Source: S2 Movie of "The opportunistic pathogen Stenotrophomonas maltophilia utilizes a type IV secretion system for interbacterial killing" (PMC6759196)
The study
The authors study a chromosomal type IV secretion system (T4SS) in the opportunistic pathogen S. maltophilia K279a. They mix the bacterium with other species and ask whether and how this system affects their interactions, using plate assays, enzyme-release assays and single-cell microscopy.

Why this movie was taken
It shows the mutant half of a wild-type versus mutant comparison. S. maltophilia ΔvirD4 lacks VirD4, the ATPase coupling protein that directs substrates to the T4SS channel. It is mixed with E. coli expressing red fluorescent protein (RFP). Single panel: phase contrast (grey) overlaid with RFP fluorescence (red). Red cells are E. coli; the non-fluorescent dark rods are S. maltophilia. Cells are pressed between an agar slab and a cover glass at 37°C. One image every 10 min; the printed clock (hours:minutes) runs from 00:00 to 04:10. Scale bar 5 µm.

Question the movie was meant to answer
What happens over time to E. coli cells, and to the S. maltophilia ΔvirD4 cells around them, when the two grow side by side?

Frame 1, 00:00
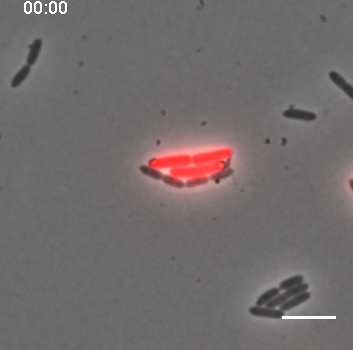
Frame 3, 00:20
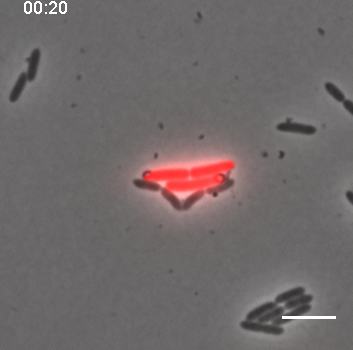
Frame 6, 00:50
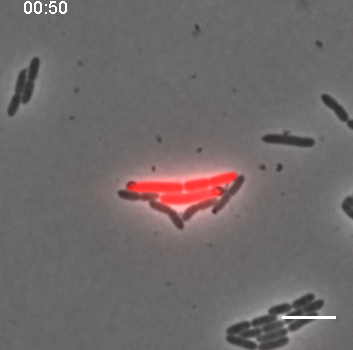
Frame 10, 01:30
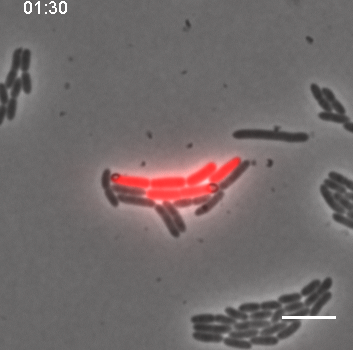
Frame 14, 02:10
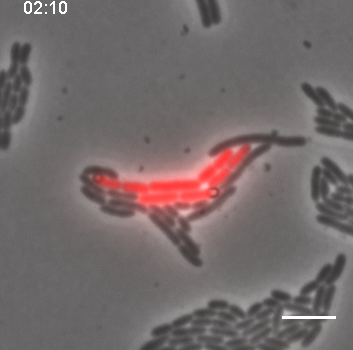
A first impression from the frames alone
One E. coli founder lineage nearly stops growing while the other two supply almost all the progeny. Seen: the lower founder starts near 5 µm, splits once around 01:20-01:30, and can still be followed as two cells at 04:10. By rough measurement their summed length rises only about 1.5-fold in the whole movie, against about 3.5-fold for all E. coli. The daughter with the polar body stays near 3 µm for over two hours, and its sister creeps to about 4.5 µm without a clear septum. The lag is already visible by 00:50, before E. coli is crowded. The population doubling time therefore hides a large difference between lineages. This founder also had the most flank contact with mutants early on. Inference: the cause could be mechanical confinement, a pre-existing slow or aged cell, or a sublethal contact effect that does not need VirD4. Later, a cell from the upper lineage that drops in above this pair also stays undivided at about 3.5 µm, which favours position as at least part of the cause. No lysis is seen, so this does not contradict VirD4-dependent killing; it shows that survival and normal growth are separate readouts.

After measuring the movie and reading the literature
One of three E. coli founders grew slowly
Of three neighbouring E. coli cells beside a competitor that cannot kill them, one grew less than half as fast as the other two from the start and left only 2 of the 18 final cells traced; it was probably already a slow cell, but with one such cell the cause is not proved.

The deciding test, many E. coli-RFP founders alone and beside ΔvirD4, cannot be run on these movies. What follows rests on one slow founder of three, and its cause is unproved.

Three RFP E. coli sit together beside a chain of S. maltophilia ΔvirD4. Traced by hand, the two upper founders lengthen from 3.9 to about 19 µm and leave eight cells each by 04:00. The lower founder, C, goes from 5.35 to 9.1 µm and leaves two. Folds are 4.9 and 5.0 against 1.7, and mask area gives the same ranking with smaller folds. C adds half as many micrometres as its sisters in the first 80 min, so greater starting length is not the reason. In the intervals compared it grows at 0.23 to 0.42 of A's rate.

An early, lasting deficit suggests that C was slow already. Crowding adds something: late on, chain ends grow about 1.5 times faster than the centre, but C's daughters are two to three times slower than centre cells beside them. The undivided cell above C, offered as support for position, grows about as fast as its sister, which divided. Early confinement is not excluded. Contact fits poorly: C has more mutant contact along its flank only at time zero, and from 00:40 the fast lineages have more, by a crude measure; contact at the poles was not measured.

C carries a round body at one pole, about 0.73 µm across, and the daughter that keeps it is slowest. In the wild-type movie S1 such bodies outlast lysis as dark spheres, and a founder with a large one is the slowest of three without attacker contact. But only two of three large-body founders are slow, founder A with a smaller body grows normally, C's body-free daughter is slow, and body size relative to cell length does not rank the five bearers by growth. The body may be a marker or a coincidence. Paleness in phase singles out the bearer daughter, not the lineage. Unlabelled E. coli alone doubled about twice as fast, none of three founders being slow, so RFP or imaging burden may contribute; clipped red prevents a test.

The paper scores only lysis here (Fig 1E, F). Its Fig 5C, another assay, plots slow and non-dividing E. coli even in controls. Slow inherited lineages and costs of polar aggregates are established, at far smaller effect. What remains is a modest caution: unlysed does not mean normally growing, and one slow founder can bias a small colony's doubling time.

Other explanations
1. Position or confinement as main cause (about 20%). For: late, chain ends grow faster (A1, B2 about 0.0054/min) than the centre (A2a 0.0037, A2b 0.0031, B1 0.0038); C lies under its sisters with both ends close to mutants from the start, so early confinement is not excluded. Against: C1 (0.0016) and C2 (0.0011) are 2-3 times slower than the centre cells; the lag predates crowding. A2b, the reader's support, grows 3.22 to 4.24 µm (1.32x), against 1.39x for its sister A2a, which divided.
2. Sublethal contact effect without VirD4 (about 8%). For: at t0 C has the larger share of lower flank within 4 px of S. maltophilia (0.25 v 0.10 for A+B), and its poles stay close to mutants; pole contact was not measured. Against: C's share then falls to 0.13, 0.17, 0.12 while A+B rise to 0.26, 0.35, 0.35 and grow fast (a crude dark-pixel measure at four time points); P is slow without contact.
3. RFP or imaging burden (contributory, about 10% as main cause). RFP E. coli double in about 110 min early on, v about 45-55 min for S10 cells, but strain and medium may differ. Clipped red blocks a test of whether C is brighter; S15/S16 gave no usable test.
4. Cell-cycle offset or mis-tracking (about 2%): C's absolute elongation is half, and phase and RFP agree.

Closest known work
Nearest opened: PMC12802146. E. coli polar aggregates are kept by one daughter and slow elongation by the share of the cell they fill. Same: polar body kept by one daughter, slower bearer (C, P). Differs: DnaK reporter, mother machine, far smaller effect; its relative-size rule does not rank the five bearers here.
PMC6792439 (opened): old-pole cells double more slowly, without progressive aggregate accumulation; discusses fluorescent proteins and light as stressors. Same: inherited slowness. Differs: pole age is known there, unknown here.
PMC6759196 Fig 5C (opened): slow and non-dividing E. coli in controls.
Openings seen in search only: PMC2957392 (mCherry fusion forms inclusion bodies in E. coli), PMC11578582 (old daughters slower, more aggregates).
Left as new: only that one founder in this published movie shows it, a single case.

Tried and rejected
Automatic cell splitting over-split saturated cells, replaced by hand lines with seeded mask. RFP brightness as burden or dilution readout: red clipped. Brightness v growth in S15/S16: too few cells. Polar body as sufficient cause: against it A and T. Relative body size as predictor: does not rank the five bearers. Phase paleness as a lineage marker: fails for C1 from 02:30. A2b as evidence for position: not specially slow.

